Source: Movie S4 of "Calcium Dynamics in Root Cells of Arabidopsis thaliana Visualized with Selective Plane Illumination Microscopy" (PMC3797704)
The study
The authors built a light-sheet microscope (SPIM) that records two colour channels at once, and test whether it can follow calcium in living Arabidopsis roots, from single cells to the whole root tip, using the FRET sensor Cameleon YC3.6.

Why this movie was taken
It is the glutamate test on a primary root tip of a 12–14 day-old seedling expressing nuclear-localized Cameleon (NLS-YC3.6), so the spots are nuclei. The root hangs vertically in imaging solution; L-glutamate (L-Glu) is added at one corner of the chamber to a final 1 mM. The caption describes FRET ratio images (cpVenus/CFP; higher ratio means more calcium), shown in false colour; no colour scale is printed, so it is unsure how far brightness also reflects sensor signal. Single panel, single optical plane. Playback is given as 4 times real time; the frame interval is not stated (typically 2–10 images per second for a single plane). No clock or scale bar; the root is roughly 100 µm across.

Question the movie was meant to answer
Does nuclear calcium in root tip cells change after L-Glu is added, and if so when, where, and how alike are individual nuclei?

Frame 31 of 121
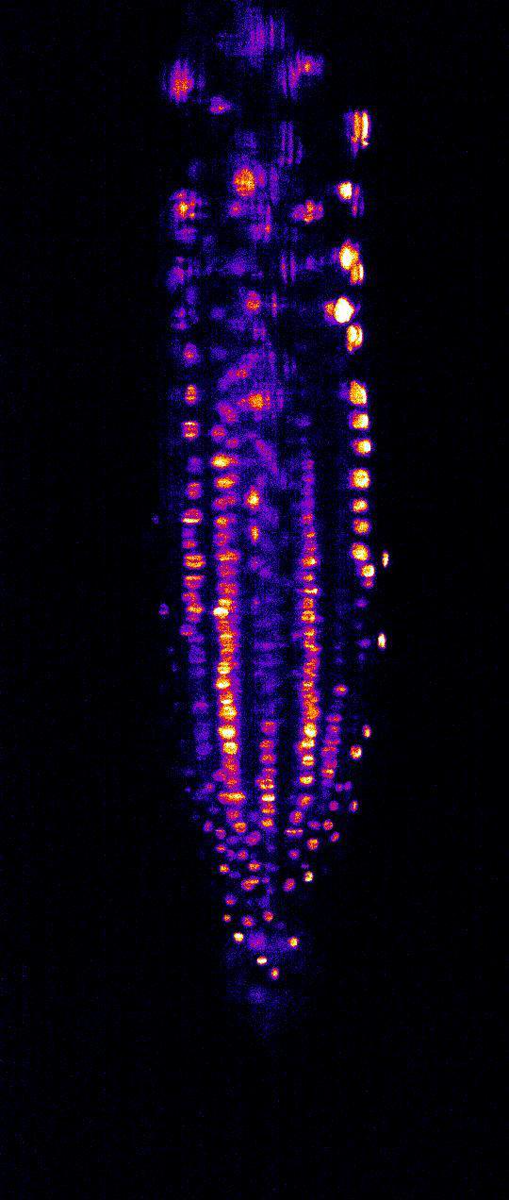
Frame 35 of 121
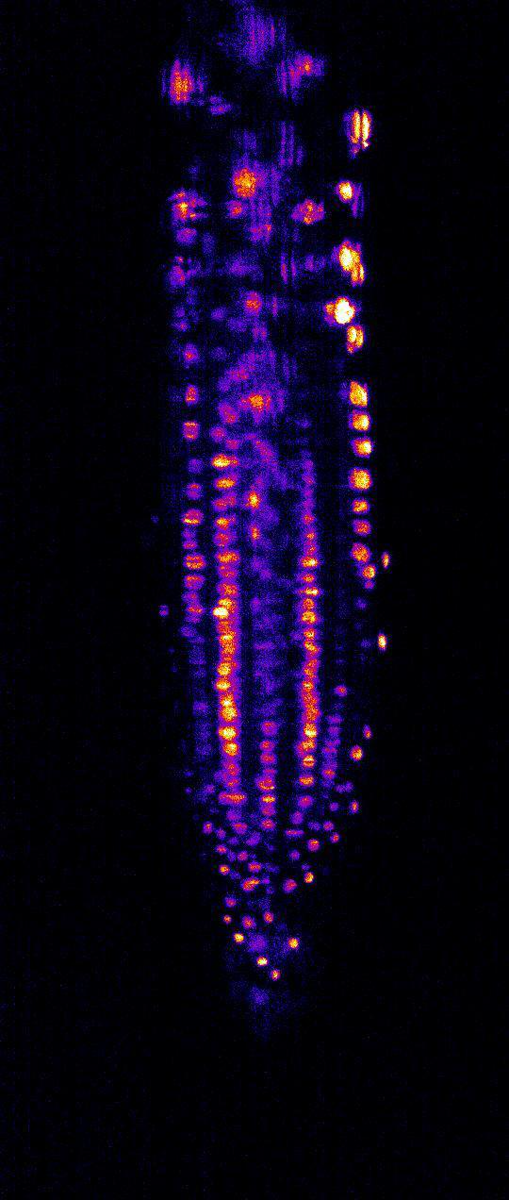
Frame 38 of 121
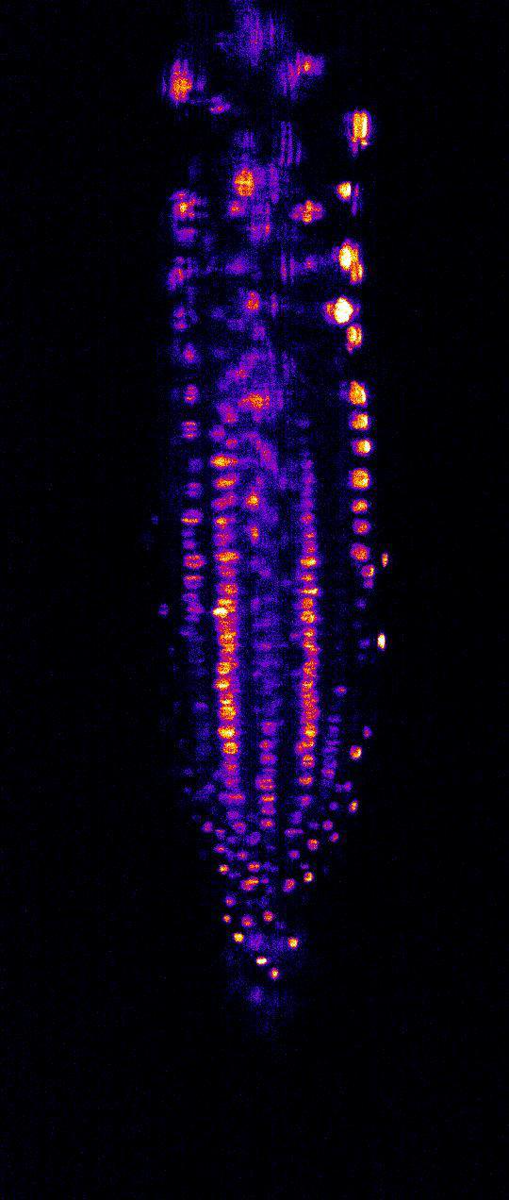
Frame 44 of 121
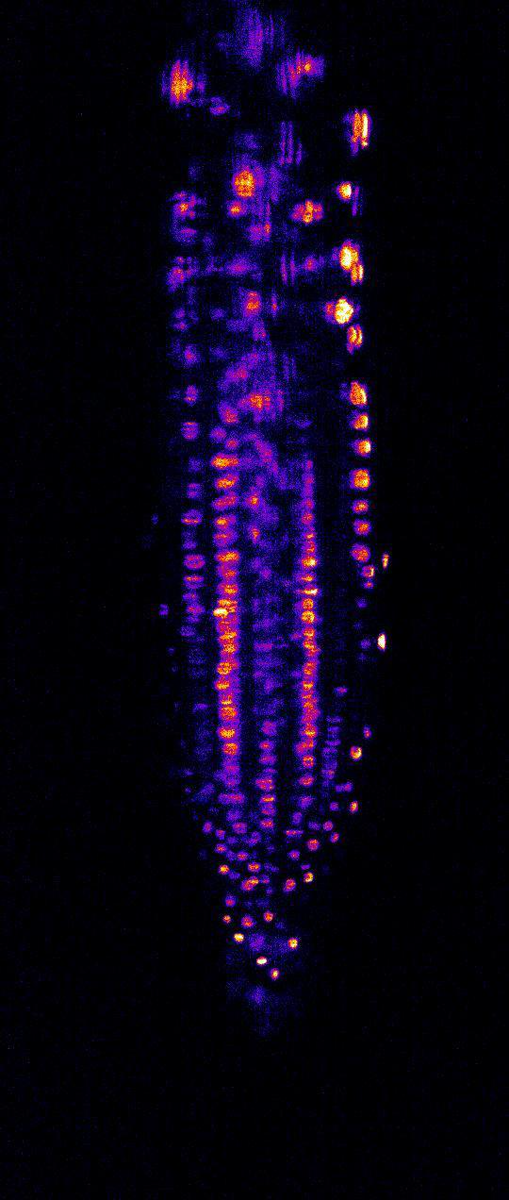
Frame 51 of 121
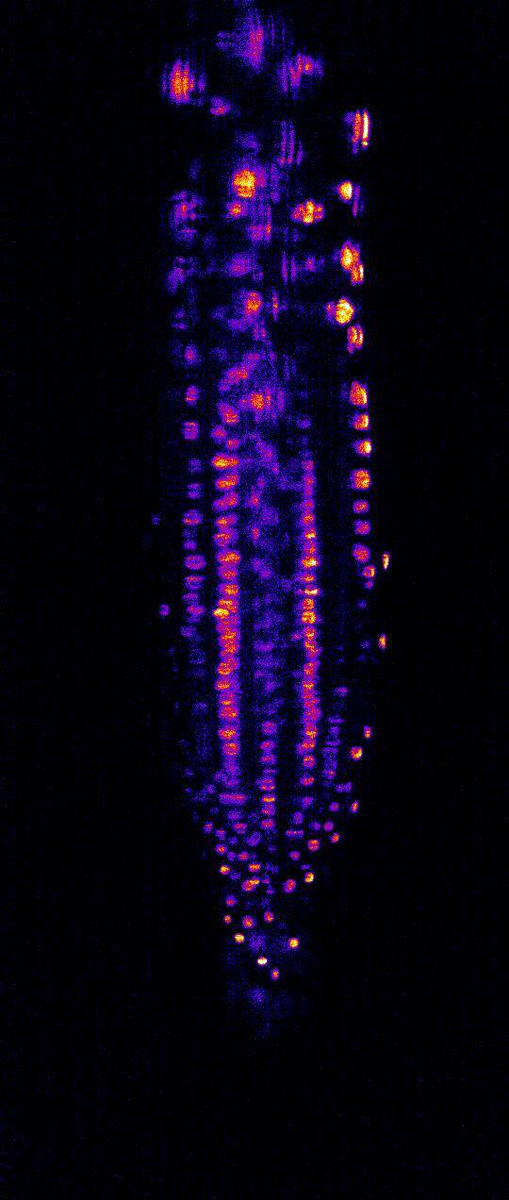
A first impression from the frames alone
Early responders appear to fall below their resting level and then recover: a post-transient undershoot. Seen: the lateral root cap nucleus that jumped first at frame 17 leaves the display ceiling by 31. At 35–38 it is visibly dimmer than in frames 1–10, and by 42–45 it is back near its starting brightness. Its outer neighbour and the lower epidermal nuclei have a similar low point near 38, and the short meristem file looks dimmer at 38 than before the stimulus. Bleaching cannot explain a dip that reverses. Inference: calcium pumps activated by the rise, for example calmodulin-stimulated Ca2+-ATPases, may keep running after entry stops and briefly push calcium below rest. A brief acidification of the nucleus could also dim cpVenus, since glutamate may enter with protons. The notes treat recovery as a plain return to baseline. Caveat: the root makes a very small displacement at about 38–42, so a change of optical section could restore some of these nuclei.

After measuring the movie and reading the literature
Calcium undershoot not shown; root motion mimics it
After glutamate, 19 of 27 early-responding root cap nuclei look dimmer than at the start, but only 3 of 27 dip and then return, and 26 of 28 nuclei change brightness the same way in two separate movements of the root, so a brief fall of calcium below rest is not shown.

What the claim most needs cannot be tested here: the two colour channels are not separate, and depth is not recorded. So this report judges whether the pixels demand an undershoot. They do not.

The first reader saw the leading lateral root cap nucleus fall below its resting brightness after glutamate and recover. The dip exists in that nucleus: 0.85 of baseline at frames 36-37, scatter 0.03, rising to 0.93 at 40-44. But it then falls to 0.76 at 55-60 and ends at 0.79. The short meristem file (n=6) is still at or above rest at 36-39, and the three lower epidermal nuclei measured are not below it; the outer neighbour is too unstable to use.

In 27 other responding cap nuclei, 19 are below their start at 34-37, with a median of 0.92. They mostly stay there: 0.90 at 42-49 and at the end. Only 3 of 27 dip and return, and only 2 of 155 responders reach their minimum in frames 31-45. What is seen is a small lasting step, not a rebound.

Movement imitates the rest. Before the response, at frame 11, the root jolts sideways; at 50-58 it drifts again. In 26 of 28 nuclei the brightness offset has the same sign both times (rho=0.74). Near the cap the root also shifts slightly at 33-36 and returns by 37-40. A motion model fitted on later frames puts the lead nucleus at 0.89 and then 0.92, against 0.87 and 0.92 observed. Displayed value therefore depends on position; that the cause is motion through the light sheet is inferred.

Several results go against a pure motion account. The same model gives 0.91 for frames 1-10, where the nucleus is 1.0, so the step from the start is unexplained. The rise has the predicted sign in only 18 of 28 nuclei. Non-responders do not dip at 34-37, although few lie near the cap. At the end they are as low as responders (23 of 29 below start), and upper epidermal nuclei keep sinking, which fits slow signal loss. A lasting calcium fall in cap cells of this root remains possible.

The only other glutamate movie, cytosolic, shows no undershoot in the median of its early region. The paper does not discuss one; Fig. 3A shows a small negative tail in six other nuclei, and Fig. S2 a mean slightly above zero at 40 s. A Cameleon study already warns that focus shift offsets the final baseline. Pumps and acidification are untested. Verdict: the reversing dip is most likely a motion artefact on a slow decline, about 70%.

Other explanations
1. Transient calcium undershoot by pumps (first reader), about 7%. For: lead nucleus 0.85, then 0.93; the fall at 34-37 is not seen in non-responders (p=0.09 between groups). Against: 3 of 27 dip and return; 2 of 155 have their minimum at 31-45; dip is not deeper after larger responses (rho=+0.47, opposite sign, sharing a divisor); none in the S6 median. Pump mechanism untested.
2. Real lasting fall of nuclear calcium in cap cells, about 18%. For: median near 0.90 from frame 34 to the end; step not explained by motion model; 19 of 27 below 1 at 34-37. Against: at 91-121 non-responders are equally low (0.897; 23 of 29 below 1; p=0.77), and 7 of 8 upper epidermal nuclei are below 1 from 50 on, sinking 0.94, 0.88, 0.82, as slow loss would do.
3. Nuclear acidification dimming cpVenus, about 3%. No pH readout; chamber buffered with MES; authors call YC3.6 pH stable. Not directly excluded.
4. Tracking or palette error, about 2%. Dip survives all five other measures. Tracking may fail at frame 11 itself, so the 26 of 28 test uses frames 13-15.

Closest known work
PMC5853299 (opened by keyword only), nearest: a Cameleon study of the pump ACA8 that states that a focus shift on wounding tobacco leaves alters the normalised ratio so the final baseline differs from the initial one. Same: baseline offset from focus change in a Cameleon ratio. Differs: tissue, stimulus, microscope. My keywords for undershoot or below-resting found nothing there.
PMC3797704 (source, opened): slight negative tail plotted in other nuclei, uninterpreted.
PMC5835324 (opened by keyword): nuclear and cytosolic sensors; no undershoot found.
PMC11894410: seen in search only, calcium homeostasis review.
Six searches of titles and abstracts found no plant report of such an undershoot; this is weak evidence of absence. Nothing biological is left as new; what is left is a caution about this movie.

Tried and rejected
Tried: phase correlation, per-nucleus tracking, palette inversion against luminance, red, core, wide and brightest-pixel measures; non-responders as control (regionally mismatched: 4 of 29 near the cap); dip against response size; jolt against second drift; motion model fitted on 42-121 and tested on 34-41 (fails to reproduce frames 1-10); same nuclei in S5; blocks in S6 and S7. Rejected: short meristem file below rest at 38; outer neighbour as evidence; motion as the full cause of the 10% step.

